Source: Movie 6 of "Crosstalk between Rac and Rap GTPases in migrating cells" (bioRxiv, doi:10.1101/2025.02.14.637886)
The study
The authors use live activity sensors and light-controlled perturbations in A431 cells, a human keratinocyte-derived cancer line, to study how the small GTPases Rac (a regulator of cell protrusion) and Rap (a regulator of cell adhesion) relate to each other.

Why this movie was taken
It belongs to the test of crosstalk in the direction from Rac to Rap. The A431 cell co-expresses photoactivatable Rac1 (mCerulean-PA-Rac1, not shown) and a Rap activity sensor (mCitrine-2xRalGDS-GBD), which moves from the cytosol to active Rap at the plasma membrane. Single greyscale panel labelled "Rap sensor", filmed by TIRF microscopy, so only signal close to the glass is seen; brighter means more sensor there. Cells are on fibronectin-coated glass. PA-Rac1 is activated by 445 nm TIRF illumination, kept on during the activation period except during image exposures. Frames are 5 s apart (12/min); the printed clock (h:min) runs from -00:03 to 00:08, with zero presumably the onset of activating light (not stated). No scale bar is visible in the frames supplied.

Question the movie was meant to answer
How do the Rap sensor signal and the cell's shape behave before and during light activation of Rac1, and where?

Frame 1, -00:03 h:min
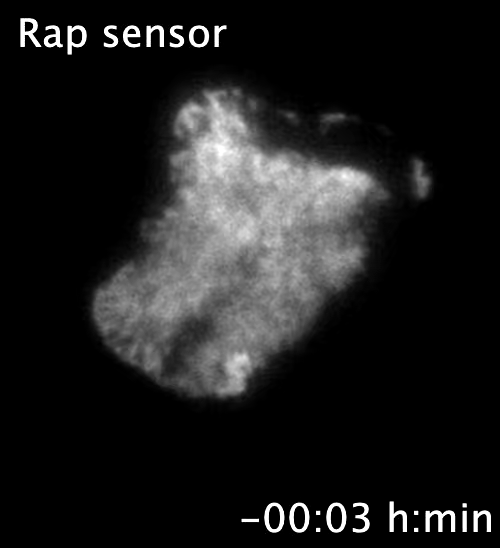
Rap and Rac are membrane-anchored switches, active when GTP-bound. Rac1-GTP drives branched actin assembly through the WAVE complex and Arp2/3, pushing out lamellipodia, while Rap-GTP works through effectors such as RIAM and talin to activate integrins, which here would grip fibronectin. The sensor's RalGDS domains bind Rap-GTP, so the sensor leaves the cytosol for the membrane wherever Rap is active. In PA-Rac1, a LOV domain blocks effector binding until blue light releases it, so the experiment asks whether Rac activity alone can raise Rap activity, and where.

The cell is now in its baseline state, before the presumed light onset. It is attached over a broad, irregular area with lobes at several sides, and sensor lies across the whole base rather than in a rim around the edge. Signal is higher in one narrow lobe, at an adjoining corner and in a small patch at the opposite margin, which may mark local basal Rap activity. Closer membrane contact or more cytosol within the TIRF field could give the same pattern, and the dark furrow may be membrane lifted off the glass. Small separate patches beyond one concave side are probably outlying contacts of this cell, or of a neighbour.

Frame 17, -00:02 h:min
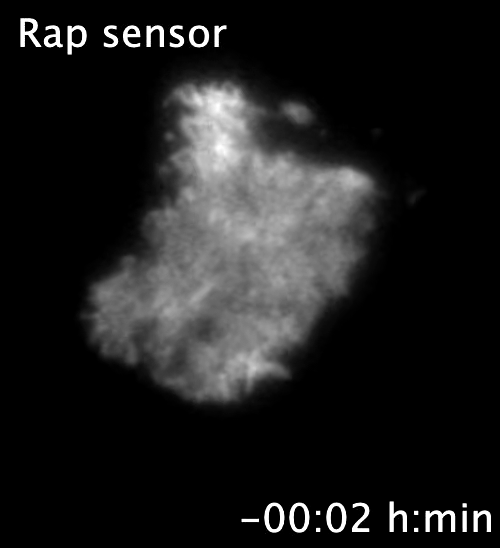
The cell is remodelling its edge without any presumed activating light, so its own actin and adhesion turnover sets the background for the Rac1 test. It is already spreading slightly: the footprint grows by about 6% in 80 s, so slow growth alone will not identify a Rac1 effect. The narrow lobe keeps rearranging finger-like folds, advances at its tip and stays the most sensor-rich region, with signal now extending closer to that tip. The opposite margin pushes a short pointed process out from its sensor-rich patch, and the broad lobe beside it creeps slightly outward as its smooth rim turns ragged. These are probably small ruffles or protrusions driven by endogenous Rac and actin, with Rap active there too, though folded membrane alone would also add signal.

The outlying patches fade, then one grows anew nearer the narrow lobe, which suggests membrane touching down briefly rather than stable adhesions. The furrow partly fills in, consistent with lifted membrane regaining contact. Sensor across the base dims by about 3%, perhaps through bleaching, and no continuous bright rim appears, so basal Rap signal remains patchy.

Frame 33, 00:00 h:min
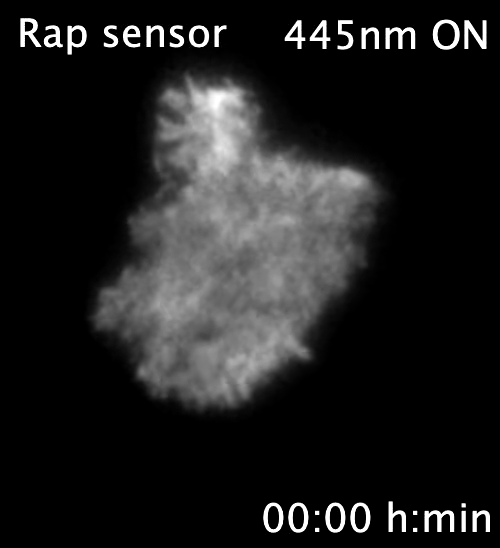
The 445 nm light has just come on, confirming that clock zero is the onset of Rac1 activation. The cell has only just entered that phase, so nearly everything that changed here is endogenous edge turnover. The narrow lobe widens along its outer flank: isolated tufts of sensor-bearing membrane extend and join into a fringe of finger-like ribs with dark gaps, and a thin spike projects from its tip. Ribs like these probably contain actin bundles or folds pressed to the glass, with the membrane between them still lifted. The small bulge farther down the same side also advances, while the broad lobe beyond it retracts, so protrusion and withdrawal roughly balance.

At the opposite margin the earlier pointed process withdraws, and a new short one forms farther along. The outlying patches disappear, supporting transient contact. Sensor stays highest in the lobe's core and the adjoining corner, with no continuous rim, so this patchy state is the reference for any Rac1 effect on Rap.

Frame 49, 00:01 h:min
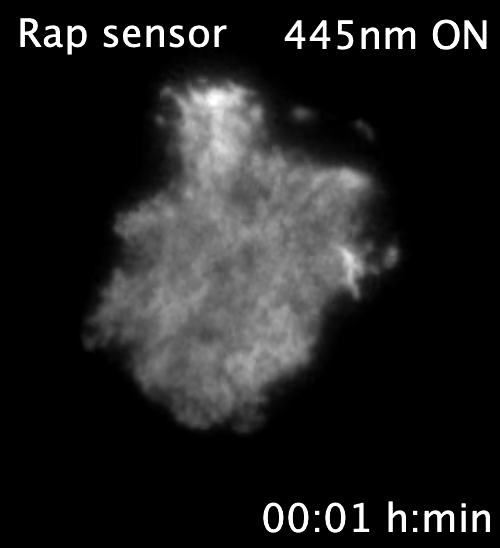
The cell begins to respond in its first minute or so of Rac1 activation, locally rather than as a uniform spread. Between the sensor-rich corner and the former pointed process, small tufts push past the margin; roughly half a minute in, a sensor-rich streak appears behind them and then lengthens and intensifies, with separate patches farther out. This is probably a Rac-driven ruffle whose leading edge touches glass ahead of lifted membrane. Rap may be activated in it, but folded membrane could also concentrate the sensor.

Patches return beyond the concave side and briefly line up as a thin arc, suggesting they are touchdown points of this cell's own raised edge. The far end of the cell and the side bulge creep outward, and the broad lobe extends again. Meanwhile the narrow lobe loses its ribbed fringe, leaving an isolated tuft that then disappears. Sensor has not risen across the base, so any Rap response is confined to parts of the edge, and endogenous turnover could still contribute.

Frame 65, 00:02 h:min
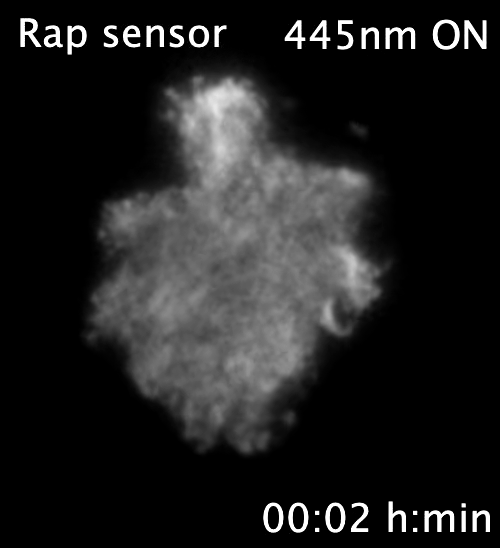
The cell keeps gaining ground at several sites: its footprint grows by about 9% in this interval, somewhat faster than before, as expected if photoactivated Rac1 drives Arp2/3-dependent lamellipodia. At the sensor-rich streak, its tail extends and curls into a hook. Membrane then fills in ahead of the streak to form a solid protrusion, while the hook becomes an arc around a dark pocket and ends as a sensor-rich crescent. This is probably a ruffle whose rim meets the glass before the membrane behind it does. A similar loop forms briefly beside the far end, then breaks up.

The far end and side bulge push farther outward, and tufts on the narrow lobe's outer flank partly merge with it. The thin arc beyond the concave side fades, and one faint patch reappears, so that contact has not stabilised.

Sensor across the base falls by about 7% as the cell spreads, while the ruffle reaches about 1.7 times base level. The newly covered ground at the far end and side bulge is dimmer than the base. Rac-driven protrusion here therefore does not by itself bring strong sensor enrichment. Local Rap activation in the ruffle remains plausible, but curled or doubled membrane could account for it.

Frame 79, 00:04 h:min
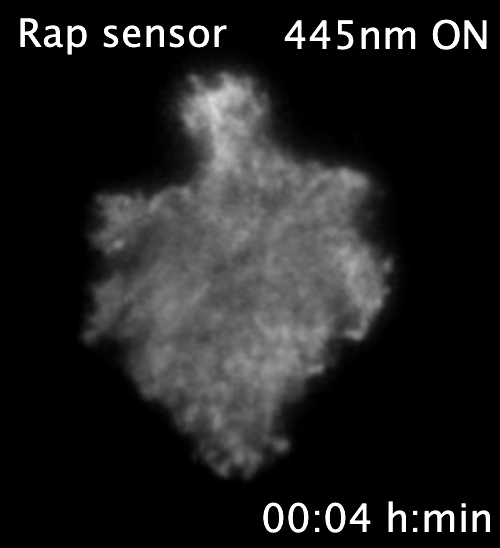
The cell keeps spreading two to four minutes into Rac1 activation, its footprint now about a quarter larger than at light onset, and its ruffles are being consolidated into attached membrane. The sensor-rich crescent disappears early, and the protrusion beside it widens and advances. A thin strand of membrane then bridges from its lower edge, enclosing a dark pocket that partly fills, as expected if a lamellipodial rim touches down before the membrane behind it. Farther along this margin, a short arc brightens, condenses into a spot and vanishes within tens of seconds while the edge advances. The far end lengthens as its two lobes merge, with small loops forming along its flank.

Spreading is uneven: the side bulge extends, but the narrow lobe loses its outer flank and its neck thins. The arc beyond the concave side reforms, then vanishes.

The brightest sensor in the protrusion eases from about 1.7 to 1.5 times base level as it broadens, and the newly covered far end and side bulge stay below base level. Folded membrane at a ruffling rim, or a brief pulse of Rap activity there, would both fit. Sensor across the base dims by a further 4%, so Rac1 activation brings no general Rap rise.

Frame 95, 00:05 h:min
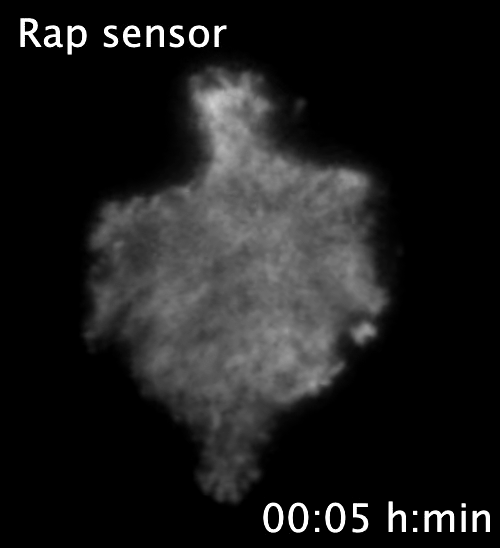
The cell is now recovering from Rac1 activation: the 445 nm label is gone almost from the start of this interval. PA-Rac1 should re-close soon in the dark, since its LOV2 domain is reported to refold within several seconds (PMC10724141), but actin and adhesions may lag. The footprint indeed keeps growing slightly for some 25 s, then begins to shrink.

Spreading gives way to redistribution. The far end keeps lengthening while its flanks draw in, leaving a dimmer, narrow extension, probably through residual tip protrusion with contraction or detachment alongside. Rac1 activation also raises Rho activity in A431 cells (PMC10724141), so contraction is plausible, though no Rho signal is seen here. The margin beside the extension first advances, then gains a sensor-rich rim. The earlier protrusion loses signal and pulls in along part of its edge, and the strand at its lower corner condenses into an isolated bright patch, either a contact left as nearby membrane lifts or a curled ruffle.

On the opposite side, the notch between two lobes largely fills. The thin arc beyond the concave side reforms and dwindles to one spot, so ruffling persists without light. Sensor across the base falls by about 6%. Because it was already dimming before and during the light, this cannot be read as a Rap activation being switched off.

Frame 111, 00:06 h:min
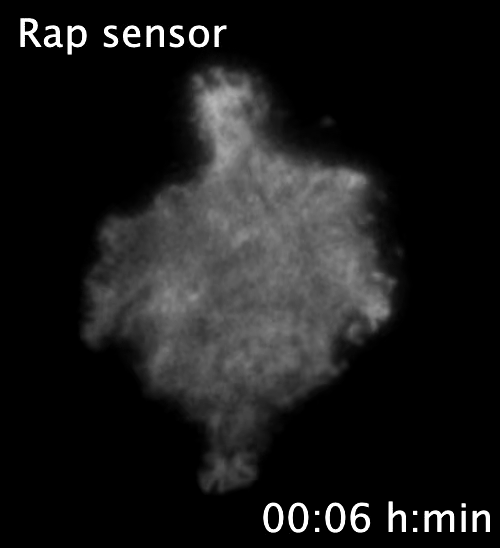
The cell is now drawing back, one to two and a half minutes after the activating light ended, when most PA-Rac1 should have re-closed in the dark. Its footprint shrinks by about 4%. The far extension stops lengthening: its tip withdraws slightly, its neck thins and dims, and the tip splits into ribs with dark gaps, suggesting that membrane between the remaining contacts is lifting. The sensor-rich rim on the margin beside it fades as that edge recedes, and the shoulder of the broad lobe nearest the narrow lobe also pulls in.

Edge activity continues elsewhere, presumably through endogenous Rac. The isolated patch dims as it opens into a loop, then a hook joined to the neighbouring protrusion, whose corner brightens and sends out small tufts. A patch that reopens this way looks more like a curling ruffle than a leftover contact. Beyond the concave side, the outlying spot vanishes and another touches down farther along. Sensor across the base changes little, so the Rap signal still follows edge structures, with membrane folding unresolved.

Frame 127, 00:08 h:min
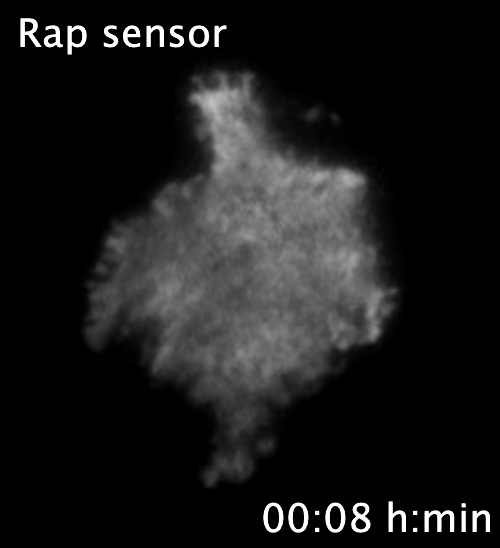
The cell keeps ruffling while it retracts, two and a half to nearly four minutes after the light ended, so these rearrangements probably depend on endogenous Rac and actin rather than lingering PA-Rac1. The hook on the former protrusion meets the neighbouring margin; its inner side brightens into a sensor-rich ring around a dark pocket, which widens and then dims toward the level of the base while the outer rim stays bright. The rim reaches about 1.5 times base level, close to the protrusion at the end of the light period, so this loop-and-fill sequence is not specific to photoactivation.

Elsewhere, contact with the glass is being lost, probably as adhesions loosen: the footprint falls by another 7%. More than half of the area gained since light onset is now gone. The far extension's tip narrows and draws back, leaving a small spot beside its neck. The broad lobe's rim becomes ribbed, and the notch beside it deepens again, with the margin between it and the extension pulling in. The narrow lobe keeps its sensor-rich core as its tip resolves into finger-like ribs. Beyond the concave side, the arc reforms and breaks into spots.

Sensor across the base stops declining and rises by about 3%, so bleaching alone did not set its level; a retracting cell may put more cytosol or membrane within reach of the TIRF field. Rac activation therefore coincided with spreading and edge-confined sensor changes, but this movie alone cannot separate Rap activation from membrane folding.

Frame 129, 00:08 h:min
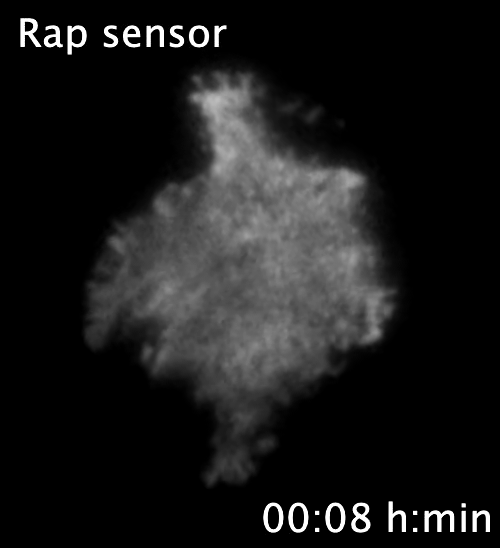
The cell shows only small edge changes over these last ten seconds or so, and its overall footprint holds, so this is the pace of ruffling without activating light. On the former protrusion, the inner side of the ring loses definition and its dark pocket evens out toward the level of the base, while the outer rim stays sensor-rich. This continues the loop-and-fill sequence and probably reflects lifted membrane settling onto the glass. Beyond the concave side, one outlying spot weakens and a new elongated one touches down nearer the narrow lobe, consistent with a raised edge making brief contacts. A small tuft also becomes distinct beside the broad lobe's notch.

The narrow lobe keeps its ribbed tip and sensor-rich core, and sensor across the base is steady. The cell thus ends with a patchy distribution that, as before activation, is highest in the narrow lobe and adjoining corner; the rim of the former protrusion is a new bright site, and the broad lobe and far extension are dim. Whether the edge signals reflect Rap-GTP or folded membrane remains open without a membrane control.

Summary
Rac1-GTP drives branched actin assembly and lamellipodia, while Rap-GTP promotes integrin adhesion and recruits the RalGDS sensor to the membrane. Before light (-00:03 to 00:00), the cell already ruffled and its footprint grew by about 8%, mostly in the first minute or so, with sensor spread across its base and concentrated in the narrow lobe and adjoining corner. With 445 nm light on, from 00:00 until just after 00:04, a ruffle appeared within about half a minute, and the cell spread at the far end, the side bulge and the margin opposite that bulge, enlarging its footprint by about a quarter. Sensor marked transient streaks, arcs and crescents on that margin, most of which faded as membrane filled in. The narrow lobe instead lost its outer flank. The footprint peaked some 25 s after the light ended, then shrank: by 00:08 roughly half or more of the gained area was lost, mainly from the flanks of the far extension, the side bulge and the margin beside the broad lobe, while ruffling continued.

Sensor across the base dims gradually, by about 6% before the light, 15% during it and 9% in the next three minutes, then recovers by about 4% at the end. Bleaching, thinner cytosol during spreading or loss of active Rap could each contribute. The total signal in the footprint rose only slightly during the light, which fits spreading of a roughly fixed amount of sensor.

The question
The movie answers partly. For shape, the answer is fairly clear: a roughly balanced edge at 00:00 becomes a broader, multi-lobed footprint by 00:04 that is partly withdrawn by 00:08, when it is still about 11% larger than at light onset. For Rap, sensor does not rise across the base during activation; it falls. It increases locally in the ruffle on the margin opposite the side bulge, to about 1.7 times base level between 00:01 and 00:03, and part of that enrichment remains at 00:04. The newly covered far end and side bulge, by contrast, are dimmer than the base. In the study's Movie 3, a migrating A431 cell without photoactivation carries sensor through its outer zone at nearly twice the central level, while a volume marker is lower there than in the centre. Rac-driven spreading here lacks that broad enrichment, which argues against strong Rap activation by Rac. The local ruffle signal could still reflect Rap, or folded or newly touching membrane. Similar structures occur without light, and one cell without a membrane reference or light-only control cannot settle causality.

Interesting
1. Sensor-rich arcs repeatedly enclose dark pockets that later fill, both under light and after it, and the later ones are nearly as bright. Ruffle rims may touch down first, perhaps with a pulse of Rap activity that helps adhesion begin. I am confident of the sequence and unsure about Rap. Ratio imaging against a membrane marker, a Rap-binding-deficient sensor and a talin or paxillin marker would test it.

2. The narrow lobe, rich in sensor throughout, lost its outer flank while other margins spread. Protrusions may compete for actin or membrane, or high basal Rap may not favour further Rac-driven spreading. The shape change is clear; the cause is speculative. Activating Rac1 locally, inside or away from such a lobe, while imaging actin and Rap would test this.

3. Retraction was selective: the margin opposite the side bulge, where the sensor-rich ruffle formed, kept its new ground for nearly four minutes in the dark, while the sensor-poor far extension thinned and the side bulge partly withdrew. Adhesions made where Rap was active may have held, or endogenous Rac may have sustained that edge; Rho, which Rac1 activation raises in A431 cells (PMC10724141), may have pulled in the rest. The pattern is clear in this one cell and the cause is a guess. Repeated light pulses with an adhesion marker, a Rho sensor and Rap or integrin inhibition would separate these.

